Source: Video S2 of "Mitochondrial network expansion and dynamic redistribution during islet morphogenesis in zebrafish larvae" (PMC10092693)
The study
The authors label mitochondria in pancreatic islet cells of living, anaesthetised zebrafish larvae, measure the mitochondrial network in 3D, and ask how its shape and position relate to cell shape and motility while the islet forms.

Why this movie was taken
It is one of the time lapses of emerging islet cells, made to look at mitochondria in the cell body and in long cellular protrusions. It shows one isolated islet cell, untreated as far as stated, from a neurod:mitoGFP;neurod:memKate double transgenic larva, 7-8 days post-fertilisation. Green: GFP targeted to mitochondria. Magenta: memKate, labelling cell membranes. Single panel, 3D visualisation of spinning disc confocal z-stacks inside a grid box; grid size not stated. Stacks were generally taken every 1-3 min, with some longer or irregular gaps for repositioning. The printed clock runs from 00:00 to 59:00, read as min:s.

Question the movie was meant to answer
Do mitochondria in the cell body and protrusions change shape or position over the imaging period, and if so, how?

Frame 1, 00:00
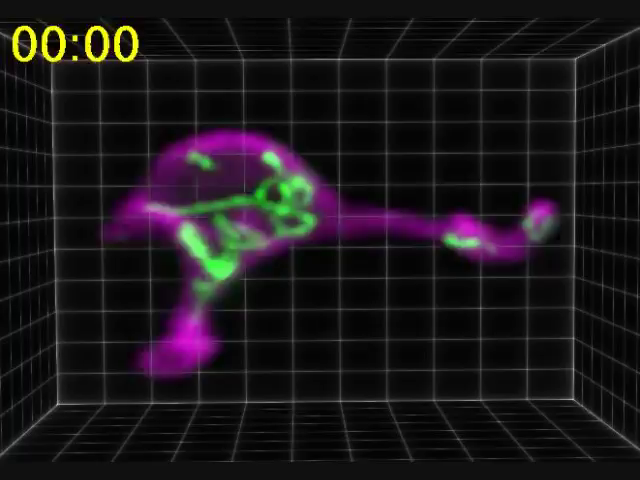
This is a single endocrine cell that neurod drives to express both reporters, still outside a compact islet and therefore likely a newly emerging islet cell. At this stage such cells extend processes through the surrounding tissue, and in other motile cells these are built by actin and supported by microtubules. Mitochondria supply ATP and buffer calcium; in most animal cells they travel along microtubules and are remodelled by fusion and fission. The movie asks whether they stay put while the cell changes shape, or shift and re-form with it.

At the start the cell is strongly polarised. memKate outlines a domed body, a long thin process with a swollen, bent end, a shorter process ending in a broad foot, and a small point beside the body. MitoGFP shows a mixed network: looped tubules cluster at the base of the long process, a long tubule crosses the body, and thick rods line up toward the short process. The dome is nearly free of mitochondria, probably because the nucleus fills it. The shaft of the long process looks empty, yet separate mitochondria sit in its distal swelling and at its tip, so some have probably been carried outward. The foot has no clear mitochondria, though a faint one reaches its neck.

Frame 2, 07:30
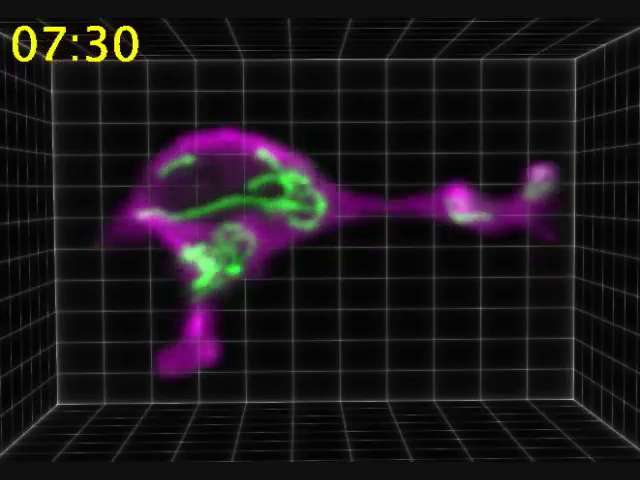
The cell is reshaping its mitochondrial network within minutes while keeping its overall polarity. At the base of the long process, the cluster of small rings has opened into longer, interlinked tubules around a larger loop. Toward the short process, the thick rods have given way to a compact tangle with a ring beside it. Tubule bending and sliding, perhaps with fusion and fission, could do this; frames 7.5 min apart cannot tell which, and a tilt of the cell between stacks could add to it. The long tubule across the body persists.

Both processes are also changing. The long shaft has thinned midway and a faint point has appeared beside its raised tip, probably actin-driven probing. Its distal mitochondria stay in the swelling and tip but change form there: the swelling's rod now carries a ring at its bodyward end, and the tip's round ring has drawn out into a narrow oval. They look held in place rather than in rapid transit. The short process has narrowed and its foot shrunk, while the faint mitochondrion at its neck is no longer visible, having perhaps drawn back into the body.

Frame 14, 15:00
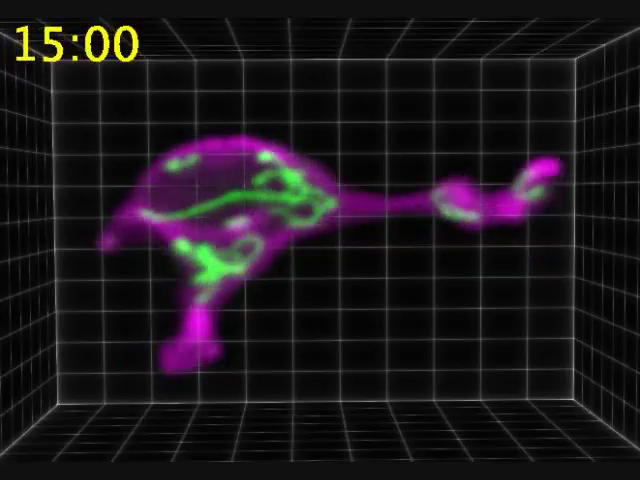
The cell keeps remodelling its network locally, and mitochondria now probe the bases of both processes. At the short process, the tangle and ring have reorganised by 09:30 into a thick branched cluster, and a faint mitochondrion reaches well down the neck; by 15:00 it has pulled back to the neck's entrance, so this reach was brief. The foot beyond holds only a very dim mitoGFP speck at one flank, about a tenth as bright as the cluster: perhaps a small mitochondrion, though an autofluorescent granule could look alike. A fragment sits apart near the long tubule; fission could have freed it, or a thin link may be unresolved. At the base of the long process, the rounded loop has been drawn to a point into the process's mouth, as a motor pulling along microtubules would do, though the body's own change of shape could also stretch it. The long tubule still spans the body.

In the long process, the faint side point is gone by 09:30, consistent with a failed probe, and the raised tip then extends. Its mitochondrion has opened into a hook behind the new tip, so membrane advance here does not require mitochondria at the very front. The one in the swelling has shifted slightly back toward the body, more jostling than delivery. A dim mitoGFP speck also lies in the small point beside the body.

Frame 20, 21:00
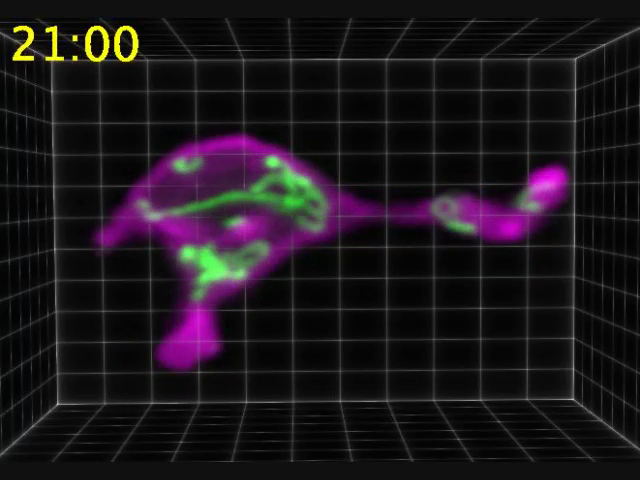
The cell draws its mitochondria back from the mouth of the long process. The loop that had tapered into that opening has been replaced by a blunt set of short loops inside the body, so the earlier reach was reversible and not the start of delivery. Opposing microtubule motors or recoil of a stretched tubule could explain this; the single 6 min step hides the route.

Out in the process, the mitochondrion in the swelling has closed from an open hook back into a small ring with a tail, the form it had at 07:30, without leaving its place, so shape can change without transport. Around it the swelling has flattened, while the tip has thickened and edged outward. Most of the tip's mitochondrion now sits at the tip's base, lagging the membrane, but a thinner limb stretches forward from it.

The short process has widened from its neck into a wedge, probably by cytoskeletal remodelling, yet mitochondria reach only its entrance and the foot still holds just its dim speck. The long tubule and the separate fragment beside it persist, so remodelling remains local.

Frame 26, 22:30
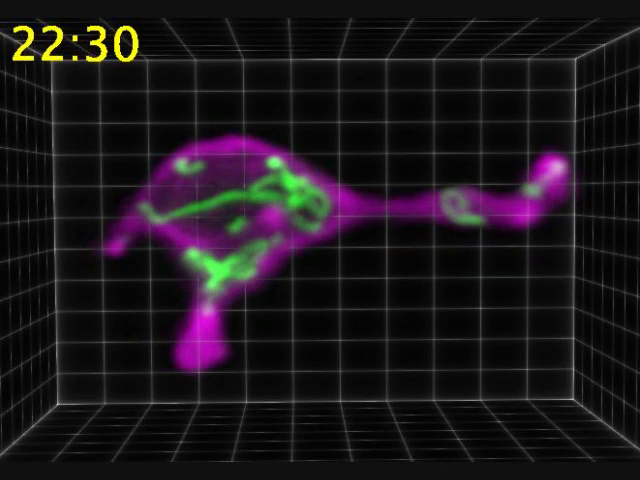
The cell is sending mitochondria to the threshold of the short process again. Within 90 s the cluster there has become a clear Y: one arm points into the neck, with faint mitoGFP just beyond it, while the former ring has stretched into an arm tapering toward the base of the long process. Pulling along microtubules could drive both, but the foot has also narrowed and swung sideways, so some of the shift may be passive. The foot still shows no clear mitochondria beyond its dim speck. The separate fragment has only turned and shortened, and the long tubule persists.

In the long process, the swelling has flattened further and the tip bends up more steeply. The ring in the swelling has moved slightly outward, probably carried with the changing shaft. The tip's mitochondrion has stretched into a dumbbell: one bright end stays at the tip's base, the other lies near the membrane's end, and a thin bridge of mitoGFP joins them. One organelle has therefore been drawn out along the tip, probably by pulling on its forward limb, rather than a second one arriving.

The speck in the small point is clearer and lies partway along it.

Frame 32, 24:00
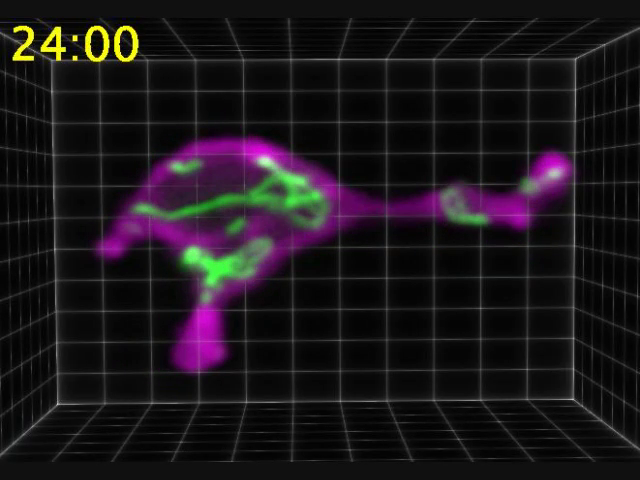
The cell keeps its mitochondria shuttling at the threshold of the short process without delivering them. The faint neck mitochondrion has slipped back toward the Y-shaped cluster while the foot barely moved, so this looks like transport or recoil rather than passive carriage by the changing foot. The cluster's arm toward the long process has likewise lost its tapered end and rounded into a loop, making that reach transient too.

On the opposite side, the long tubule's end has straightened toward the small point beside the body. The speck in that point, partway along it at 22:30, now lies brighter at the point's thickened base, so a small mitochondrion has probably moved bodyward rather than entered; it stays apart from the tubule.

In the long process, the ring in the swelling has opened into a hook with a longer tail, reshaping almost in place. The tip's mitochondrion is still a dumbbell: its forward end has condensed into a compact spot behind the membrane's end, and the thin bridge to the spot at the tip's base persists. This favours one stretched mitochondrion over two.

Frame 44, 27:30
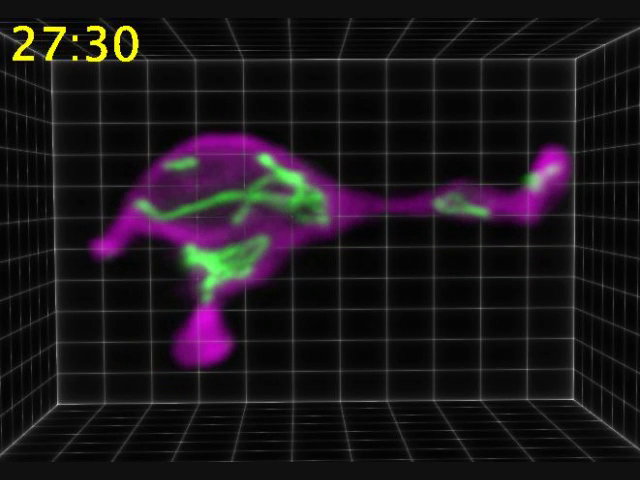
The cell appears to be reconnecting mitochondria in its body while it keeps those in its processes in place. The fragment beside the long tubule stays separate through 26:00, but by 27:30 it forms the end of a slanting branch that meets and crosses the tubule. Fusion would explain this, though elongation at another depth could look the same. The open loops at the base of the long process have meanwhile collapsed into a denser bundle.

At the short process, the Y's rounded knob has spread into a fan, and the neck mitochondrion now nearly joins it. The foot has rounded into a bulb, still with no more than its dim speck.

The small point lengthened by 26:00, and its speck, at the base at 24:00, lies farther out again and stays there at 27:30. A small mitochondrion probably shuttles within the point, either moved along it or carried by the extending membrane.

As the long process's swelling flattens, its hooked mitochondrion narrows into an elongated loop and shifts slightly bodyward, probably squeezed by the shaft. The tip's dumbbell shortens and its bridge thickens while the membrane extends, as a stretched organelle would do on recoil.

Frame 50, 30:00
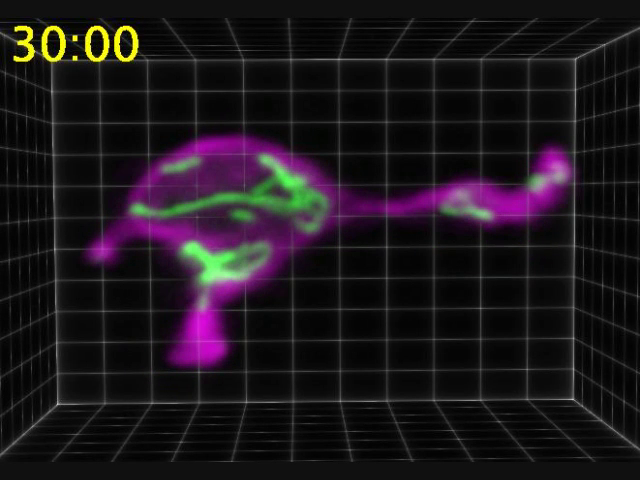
The link between the fragment and the long tubule is no longer visible. The slanting branch that crossed the tubule at 27:30 now stops at it, leaving a short mitochondrion alone on the other side. Brief contact followed by separation, or fusion then fission, would fit, as would two mitochondria overlapping in depth, so this does not settle whether they had joined. The dense bundle at the base of the long process has also reopened into a loop, again without entering the shaft.

At the short process, the fan has drawn together into thick arms and a narrow loop. The neck mitochondrion looks thinner and fainter and reaches slightly farther in as the foot flares from a bulb into a wedge. Motor pulling or stretching by the changing neck could do this; the foot beyond still holds only its dim speck.

In the long process, the swelling arches and the tip's sharp bend becomes a smoother curve. The mitochondria there remain at their posts: the swelling's edges outward, probably with the shaft, and the tip's dumbbell bends with the curve, its bridge still visible. The small point's speck sits near that point's end.

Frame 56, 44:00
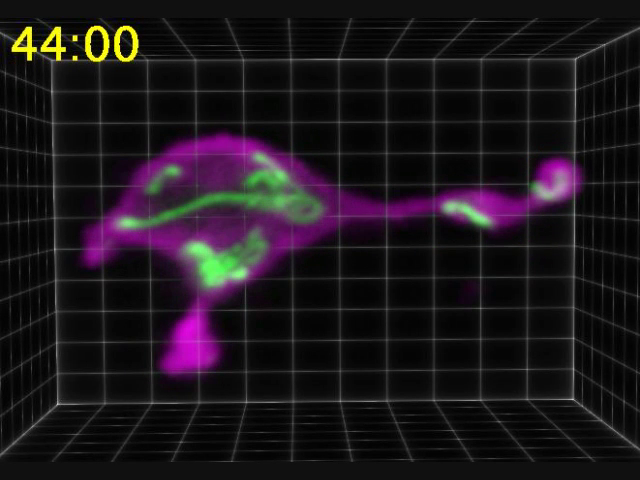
Across this 14 min gap in the record, the cell again withdraws mitochondria from the short process. The neck mitochondrion is gone and the cluster behind it has condensed into a thick, knotted mass, so its slightly deeper reach at 30:00 was another reversible excursion. The neck has thinned and the foot has shifted outward, its dim speck moving with it; a speck that travels with the foot's flank is probably held there. The short mitochondrion left alone below the long tubule is also gone, having perhaps fused or moved out of view.

On the opposite side, the long tubule's end has advanced into the base of the small point, which has broadened and shortened. Microtubule transport could do this, but the changing body may have carried it. The point's own speck now lies close to the tubule's end, still distinct from it.

The long process now narrows between its swelling and tip, and the tip has rounded up, perhaps as its cytoskeleton contracts. The swelling's mitochondrion has become a single rod almost in place, and the tip's dumbbell has bent into an even hook following the curled membrane, as one continuous mitochondrion would.

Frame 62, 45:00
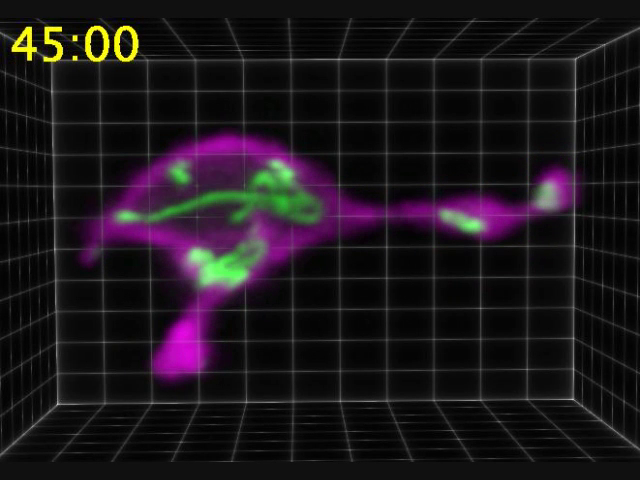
Within one minute mitochondria in several distant parts of the cell shorten or change outline together, which fits a small tilt of the whole cell better than separate contractions. In the tip of the long process, the hook has become a short wedge near the tip's base as the membrane partly uncurls. The swelling's rod has shortened and thickened almost in place, and a rod beside the dome has become a small lobed clump. None of this shows fission.

In the body, a short branch now hangs from the long tubule toward the short process's cluster, about where a slanting branch showed at 27:30, so that link may have persisted out of view. The cluster's knotted mass has opened into a bar and loop; no junction between branch and cluster is visible. The tubule's bright end narrows where it meets the rest but remains continuous. The small point has narrowed, and its speck lies farther out than at 44:00, probably a small mitochondrion shifting within it.

The short process's neck has thickened and its foot has swung sideways, still holding only its dim speck; the process again reshapes without mitochondria entering from the cluster.

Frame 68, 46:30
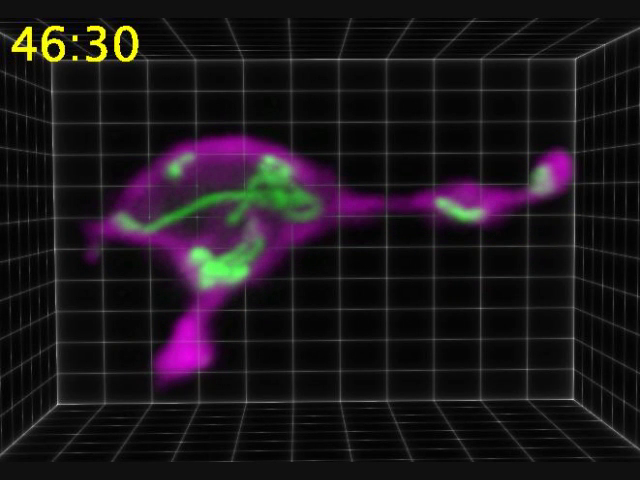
Within 90 s the cell returns most of the way to its arrangement at 44:00, so much of the compaction at 45:00 was reversible, either elastic recoil or rotation of the cell or its organelles. Beside the dome, the lobed clump is again a short rod following the membrane. In the long process's swelling, the rod has lengthened slightly and bowed along one edge as the shaft arches, probably bending with its surroundings, since it barely moves along the process.

The tip swings upward and lengthens, and its mitochondrion swings with it while staying at the bodyward side, so it keeps its post relative to the membrane.

The long tubule's bright end now joins the rest through a sharp, continuous kink, with no sign of fission. The end turns away from the small point, which has become blunter. The point's speck is dimmer but still there, so the probable small mitochondrion remains in it, perhaps partly out of view.

At the short process, the cluster's loop has narrowed, and the foot has drawn out a faint trailing edge, still with only its dim speck.

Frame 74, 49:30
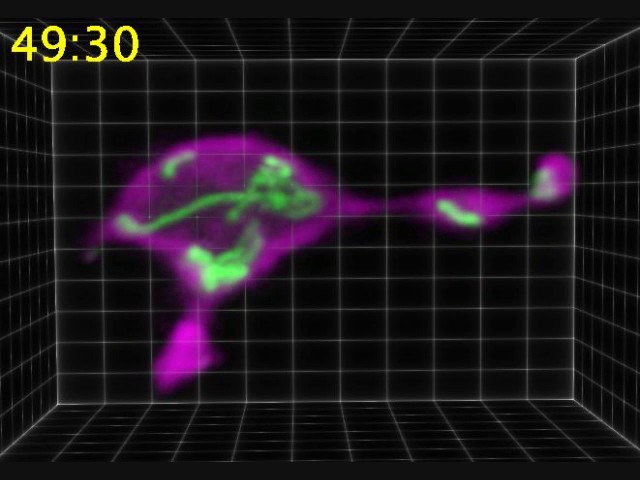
The cell's mitochondrial network is in a calmer phase: over 3 min its main parts keep their places while parts of both processes reshape. The largest change is in the short process, where the neck thins and the foot loses its broad end, lengthening to a taper and putting out a faint side point, probably through cytoskeletal remodelling. The foot's dim speck lies beside that side point. Behind it, the cluster's rounded knob has drawn out into an arm and its lower end edges toward the neck, yet nothing follows it in, so this is reorientation at the threshold.

Beside the dome, the short rod has become longer and thinner along the membrane, continuing its recovery from 45:00. The long tubule keeps its kinked end, still continuous.

In the long process, the swelling flattens and its mitochondrion straightens almost in place, while the tip rounds up with its mitochondrial wedge still at the base. Both remain held locally as the membrane changes. The small point has thinned around its speck, which is clear again and lies apart from the tubule, so it is more likely a small resident mitochondrion than something newly delivered.

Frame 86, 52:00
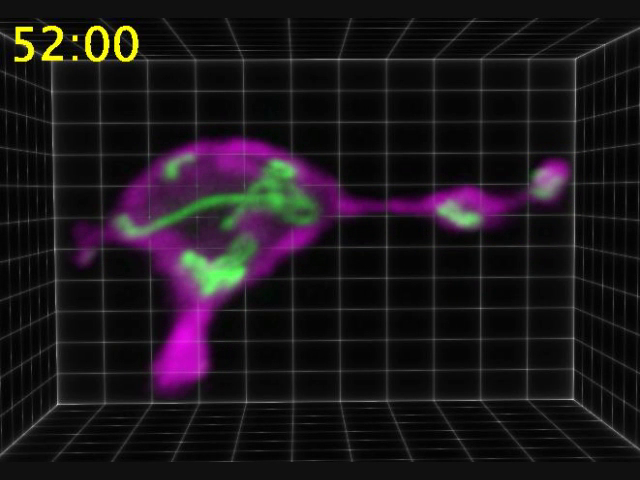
The cell stays calm until 51:00, then within a minute reshapes all its outlying parts. The small point beside the body starts to broaden by 51:00 and is a lobed extension by 52:00, probably through actin-driven protrusion. Its speck persists in place near the end, as a small mitochondrion held there would, while the long tubule's bent end stops at the base and delivers nothing.

The short process thickens at its neck and withdraws the foot's side point, another short-lived probe. The cluster shortens its upper arm, and its lower end reaches the neck's entrance, partly carried by the body, yet no mitochondrion passes into the wider neck, so narrowness alone probably does not keep them out. The foot keeps its dim speck.

In the long process, the swelling bunches up between 51:00 and 52:00 and its mitochondrion becomes shorter and thicker in place. Over the same minute the tip shrinks around its mitochondrion, which opens from a wedge into a curve and now fills more of it: the membrane retreats toward the organelle, rather than the organelle advancing. Such simultaneous changes could be compression, or a tilt of the whole cell.

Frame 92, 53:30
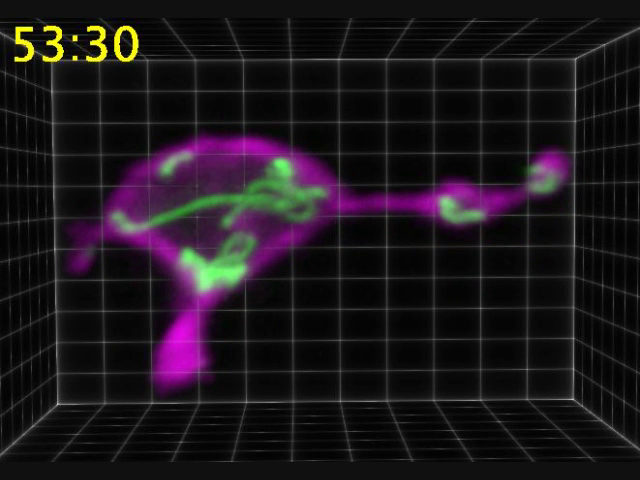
At the base of the long process, a mitochondrial arm reaches toward the shaft again. The loop there has flattened, and a thin arm beside it points into the process's mouth; microtubule motors could pull it out, as I suggested for the reach at 15:00. The shaft has thickened, but no mitochondria are visible in it, so this is not yet delivery.

Farther out, the swelling's compact mitochondrion has opened into a hook, while the tip's keeps its curve along the membrane, both almost in place. Re-extension within 90 s suggests that the compaction at 52:00 was elastic or rotational rather than fission.

The body bulges toward the small point and carries the long tubule's bent end with it, probably passively. The point lengthens past its speck, which stays behind the front: a probable small mitochondrion that the advancing membrane leaves in place.

At the short process, the cluster's upper arm has opened into a clear loop. The foot puts out another faint side point next to its dim speck, and still receives nothing from the cluster.

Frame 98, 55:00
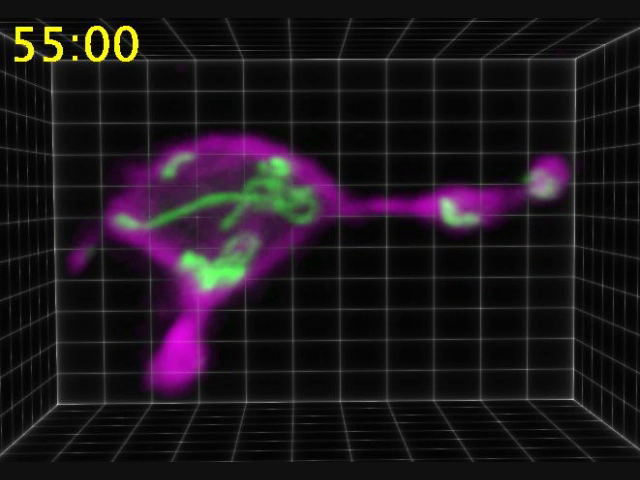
The cell takes back the mitochondrial arm it had extended toward the long process. By 55:00 the thin arm at the process's mouth has been replaced by rounded loops inside the body, so this reach, like the one at 15:00, was reversible and ended without delivery. Release from a motor or recoil of a stretched tubule would explain a withdrawal within 90 s. The shaft has thinned near the body and still shows no mitochondria.

Farther out, the swelling spreads along the shaft while its hooked mitochondrion shortens only slightly in place. The tip's curved mitochondrion gathers into a rounder clump, perhaps by folding or rotating; both remain at their posts.

The long tubule's bent end has swung to point at the small point, joined to the rest by a thinner but continuous stretch. The small point itself has lost its side lobe and narrowed, its speck staying put, which again suggests a resident mitochondrion. The short process likewise withdraws its side probe, while the cluster behind its neck barely moves and the foot keeps only its dim speck.

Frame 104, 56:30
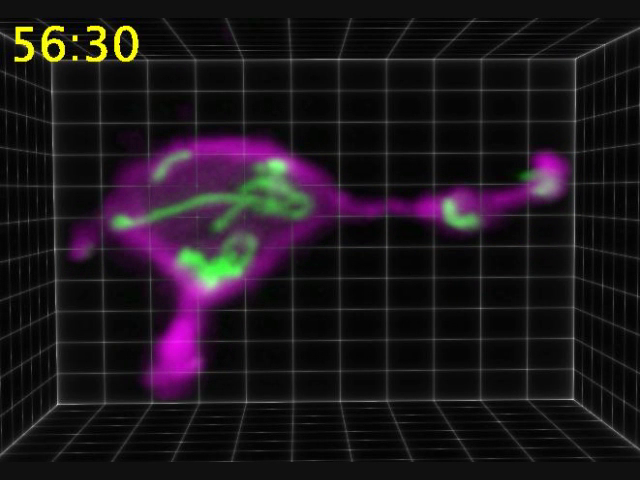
The cell holds its mitochondria near their posts while straightening some of them and pulling in membrane around others. The long tubule has lost the kink near the small point, and its bent end has gathered into a round knob, still continuous with the rest. Tension along a microtubule or rotation of the end could straighten it this way. The rod beside the dome also lengthens and thins along the membrane.

The small point shortens back to its speck, membrane again retreating to the probable mitochondrion. In the long process, the shaft becomes thin and beaded and the swelling rounds up, its hooked mitochondrion curling more tightly in place. The tip bends upward, leaving its mitochondrion at the base as a curve whose bodyward end is now drawn out.

At the long process's base the loops flatten toward the opening without entering it. The short process's neck narrows, its cluster barely moves, and its foot, now stretched to its greatest length so far, still holds only its dim speck.

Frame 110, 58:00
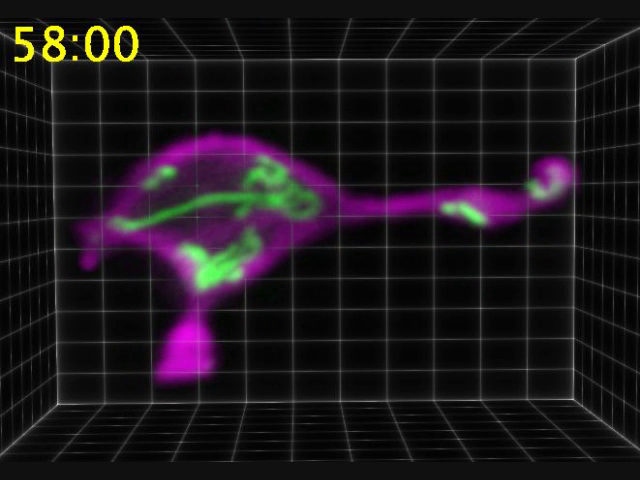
The cell swings back within 90 s to almost the arrangement it had at 44:00. The long process's shaft becomes smooth and thicker as the swelling spreads, the swelling's curled mitochondrion opens into a slanted rod, and the tip's becomes a single hook along the curled membrane, each close to its form 14 min earlier. In the body the long tubule's knob draws out into a tapered end, and the slanting branch and the rod beside the dome both shorten. So many parts returning together point to a whole-cell change, either a tilt between stacks or elastic return of the cell, and not to separate fusion, fission or transport events.

The small point joins the body more broadly and extends, while its speck now lies near the base beside the tubule's end, again as at 44:00.

The short process's neck narrows and its foot, long and tapered at 56:30, draws in to a compact wedge with only its dim speck. Behind it, the cluster's loop closes into narrow arms and its end points at the neck without entering.

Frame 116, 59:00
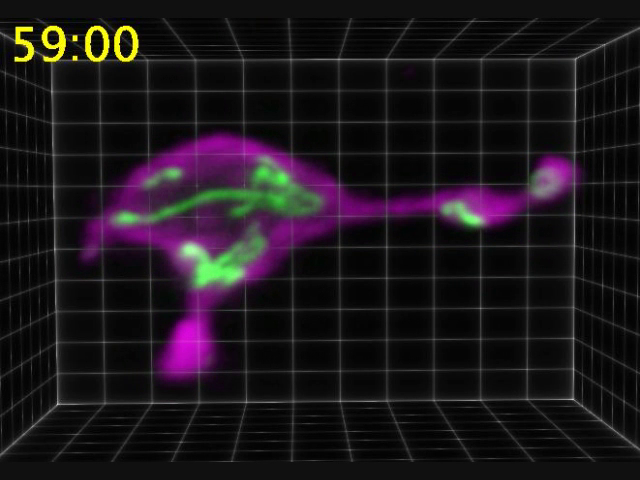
The cell ends the recording with small changes around its posts. In the tip of the long process, the hooked mitochondrion has closed almost into a ring as the membrane uncurls, a form like the one it had at the start. The swelling's rod only gains a kink at its bodyward end while the shaft thins; the tight hook of 56:30 does not return.

At the long process's base, the rounded loop tapers toward the opening without entering the shaft. The long tubule's end gathers back into a knob with no gap, and the small point narrows around its speck, which is dimmer and lies farther out again. At the short process, the cluster's upper arm curls and its lower end draws back slightly even as the neck widens; the foot keeps its dim speck.

Across the hour, mitochondria repeatedly reached process entrances and withdrew. I saw none pass into the foot or along the long shaft, though gaps between stacks could hide fast transits. The specks in the foot and small point may be small mitochondria that were there all along.

